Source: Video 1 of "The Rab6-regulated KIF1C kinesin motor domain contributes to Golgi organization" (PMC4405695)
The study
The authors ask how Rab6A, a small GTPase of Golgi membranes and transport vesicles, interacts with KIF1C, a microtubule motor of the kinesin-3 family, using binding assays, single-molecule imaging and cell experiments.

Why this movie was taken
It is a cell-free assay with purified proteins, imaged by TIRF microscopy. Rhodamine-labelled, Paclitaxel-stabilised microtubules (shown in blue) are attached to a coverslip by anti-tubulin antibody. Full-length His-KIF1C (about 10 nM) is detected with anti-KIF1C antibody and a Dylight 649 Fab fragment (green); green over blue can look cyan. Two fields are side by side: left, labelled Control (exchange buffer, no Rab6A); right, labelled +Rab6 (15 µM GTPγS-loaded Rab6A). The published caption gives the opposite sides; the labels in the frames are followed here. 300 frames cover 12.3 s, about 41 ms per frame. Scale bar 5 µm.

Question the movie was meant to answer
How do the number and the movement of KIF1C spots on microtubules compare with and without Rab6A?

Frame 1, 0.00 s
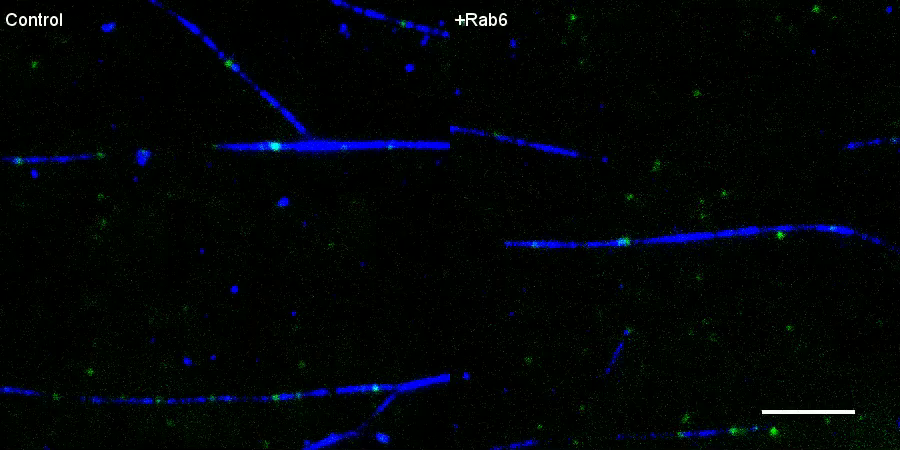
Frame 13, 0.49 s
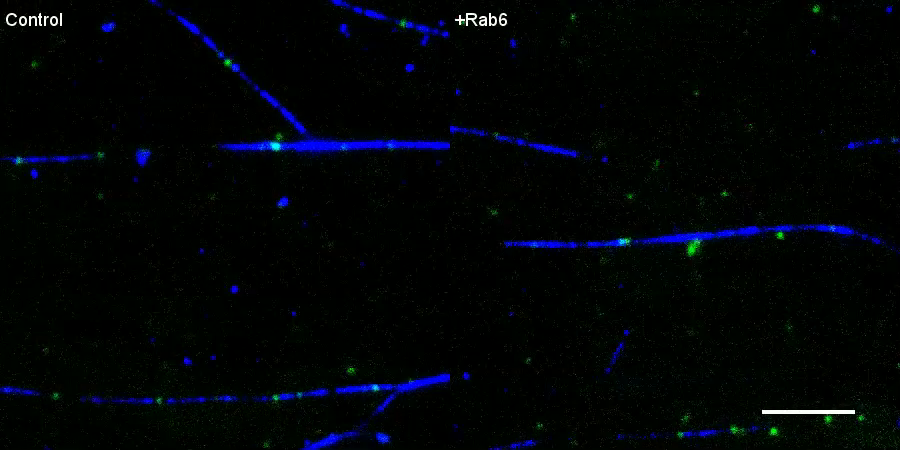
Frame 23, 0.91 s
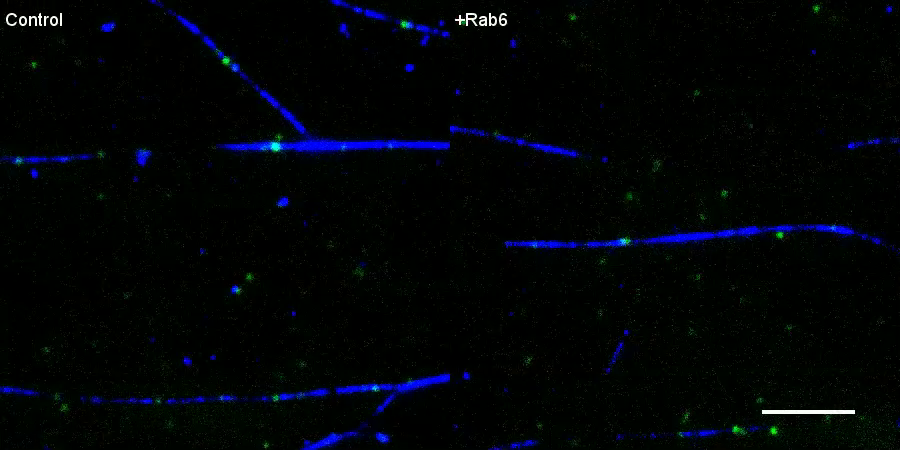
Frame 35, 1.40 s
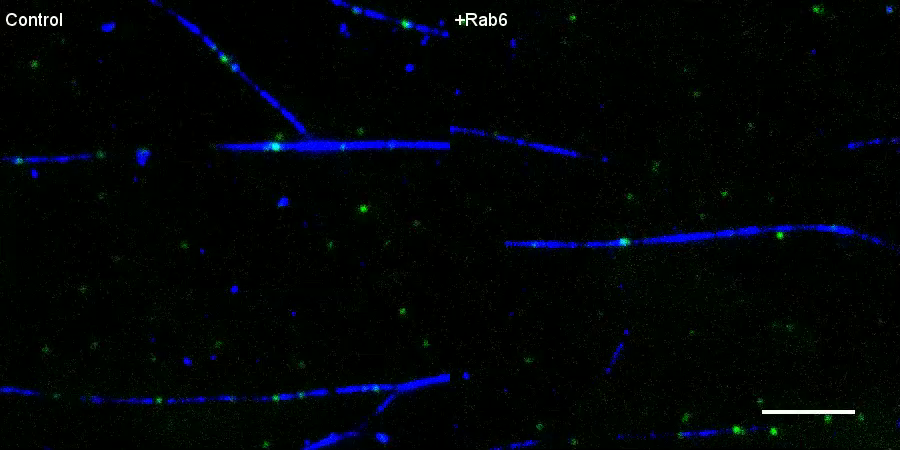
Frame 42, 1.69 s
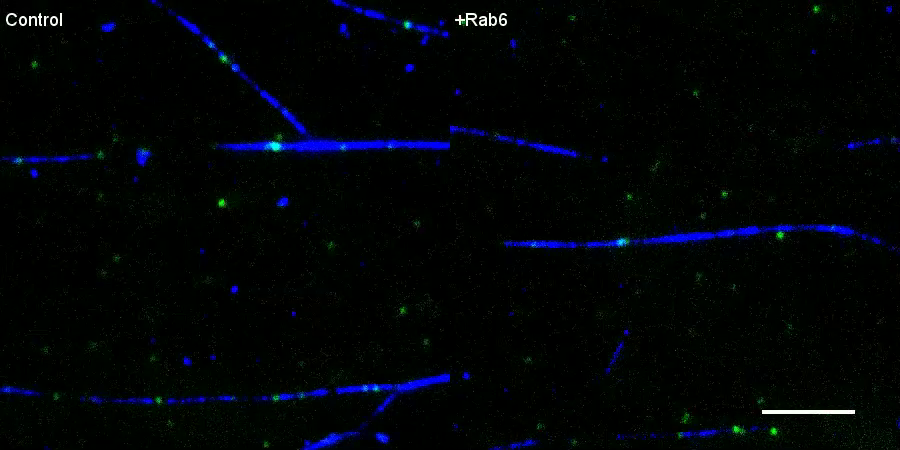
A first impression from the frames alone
Static occupancy per track length is similar in the two fields, but movement and turnover differ. The notes count about 21 track-bound signals on about 57 µm of track in the control and about 14 on about 40 µm with Rab6A, so density is nearly equal. Advancing signals are about ten against one, and lasting new appearances about 17 against four or five. A simple loss of affinity should lower both occupancy and activity. One inference is that Rab6A blocks new, productive engagement of active motors but cannot remove KIF1C already locked on the lattice or stuck beside it. Static molecules would then dilute a spot count, so counting landings and runs would be the more sensitive readout. There is one field per condition, few events, and the caption gives the opposite sides.

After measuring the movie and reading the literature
Rab6A field: fewer moving motors, stationary density unresolved
In this single pair of fields, 13-15 motor spots moved along tracks without Rab6A and one moved with it, while stationary spots were about equally dense; but the stationary comparison is too small to show that they are spared, and the paper's pooled numbers imply that they fall by about 29%.

What cannot be tested comes first. Rab6A was mixed with KIF1C before imaging, so this movie contains no motor known to have bound before meeting Rab6A. "Cannot remove locked KIF1C" is therefore untested, and there is no second movie of the assay.

What is seen is one field per condition. Along 8 Control and 6 +Rab6 microtubules, 13-15 spots advanced in Control and one with Rab6A. Movers lie on 6 of 8 Control microtubules, though 8 of 15 are on a single one; with microtubules as the unit, p is 0.03-0.06. Static signals occupy 0.210/µm in Control and 0.243 with Rab6A. Total occupancy is modestly lower with Rab6A at every threshold, ratio 0.76-0.89.

Two parts of the finding are weaker than stated. First, similar static density is not shown to be equality: the ratio's 95% range is 0.41-2.23. Second, turnover depends on the definition. Landings of at least 0.5 s at unused sites are 11-14 against one, but all new appearances of that length fall only about twofold, not significantly, and those lasting 2 s or more do not fall at threshold 6. Persistence of static signals is no clearer: by site it is 12/18 and 12/15, while continuous tracking gives 9/14 and 6/15.

The labels in the frames are right. Both fields are parts of the panels in Figure 5 supplement 1A, matching after scaling; the caption's sides are reversed.

The paper already gives most of the answer. In pooled data of over 14,000 motors per condition, density falls from 0.321 to 0.225/µm and the moving percentage from 2.13 to 0.86. I calculate that moving density falls 72% and immobile density 29%. So static molecules do dilute a spot count, as the reader proposed, but they fall as well. Methods say so directly, adding that a 6% long-lived pool was present with or without Rab6A. My explanation is a general loss of engagement that weighs more on moving motors, with near-equal static density here by sampling; the mechanism is inference.

The nearest outside paper that I opened, PMC6584639, already scores KIF1C landings, runs and immobile motors separately, with activators in place of Rab6A. What is left as new is a small landing count for one field pair. I found no published KIF1C landing rate with Rab6A in the searches made, which is weak evidence of absence.

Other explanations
1. Rab6A blocks new engagement but spares already locked KIF1C, about 8%. For: movers 13-15 vs 1, fresh landings 11-14 vs 1, static ratio 1.04-1.15. Against: Rab6A and KIF1C were mixed before imaging, so no motor is known to have bound first; the immobile pool falls in the pooled data; continuous tracking shows no longer static life with Rab6A; new signals lasting >=2 s are not fewer at threshold 6.
2. Much of the long-lived static signal in this movie is inactive, aggregated or surface-held KIF1C that ignores Rab6A. For: +Rab6 signals persist off track (21/24) as on track (12/15), p=0.66. Against: on-track density is 10-14 times chance. Compatible with the best explanation; about 35% that it covers most of the long-lived pool here.
3. Field differences (bundling, one busy microtubule) cause the mover and landing gap, about 12%. For: 8 of 15 movers and 7 of 14 fresh landings lie on one Control microtubule, and microtubule-level p values are 0.03-0.11. Against: movers occur on 6 of 8 Control microtubules, and the paper's pooled data show the same direction.
4. Swapped labels, under 2%: both fields map to Figure 5 supplement 1A with the frame labels correct.

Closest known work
PMC4405695 (source; opened). Same: Rab6A lowers density and lowers movement more; immobile and long-lived pools described. Differs: says the immobile pool is susceptible too. Left as new: only a landing count and a static/moving split for this one field pair.
PMC6584639 (opened). Nearest outside paper: same motor in TIRF, with landing events, running and immobile motors scored separately. Differs: activators PTPN21 and Hook3; Rab6 inhibition cited, not tested.
PMC9365671 (opened). Landing rate and processive fraction for autoinhibited kinesin-1. Differs in motor and regulators.
PMC7746232 (opened by word search only, no match) and PMC8604404 (abstract only). Kinesin-binding protein blocks motor-domain attachment to microtubules. Differs: not a Rab.

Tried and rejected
Chance overlap as the source of on-track spots: rejected, 1.4 and 1.2 expected against 19.6 and 12.0. Poorer detection with Rab6A: rejected; faint spots are missed more in Control. Duplicate frames, bleaching: not seen. Label swap: rejected. Raw new-track count as a landing rate: weak, since blinking and broken tracks inflate it; reported beside fresh-site landings. "Static signals persist longer with Rab6A": rejected, the two methods disagree. A check returned nothing and was rerun as a check. Corrected from my first draft: occupancy ratio range is 0.76-0.89, not 0.79-0.89, and the tenfold fall in arrivals holds only for fresh-site landings.

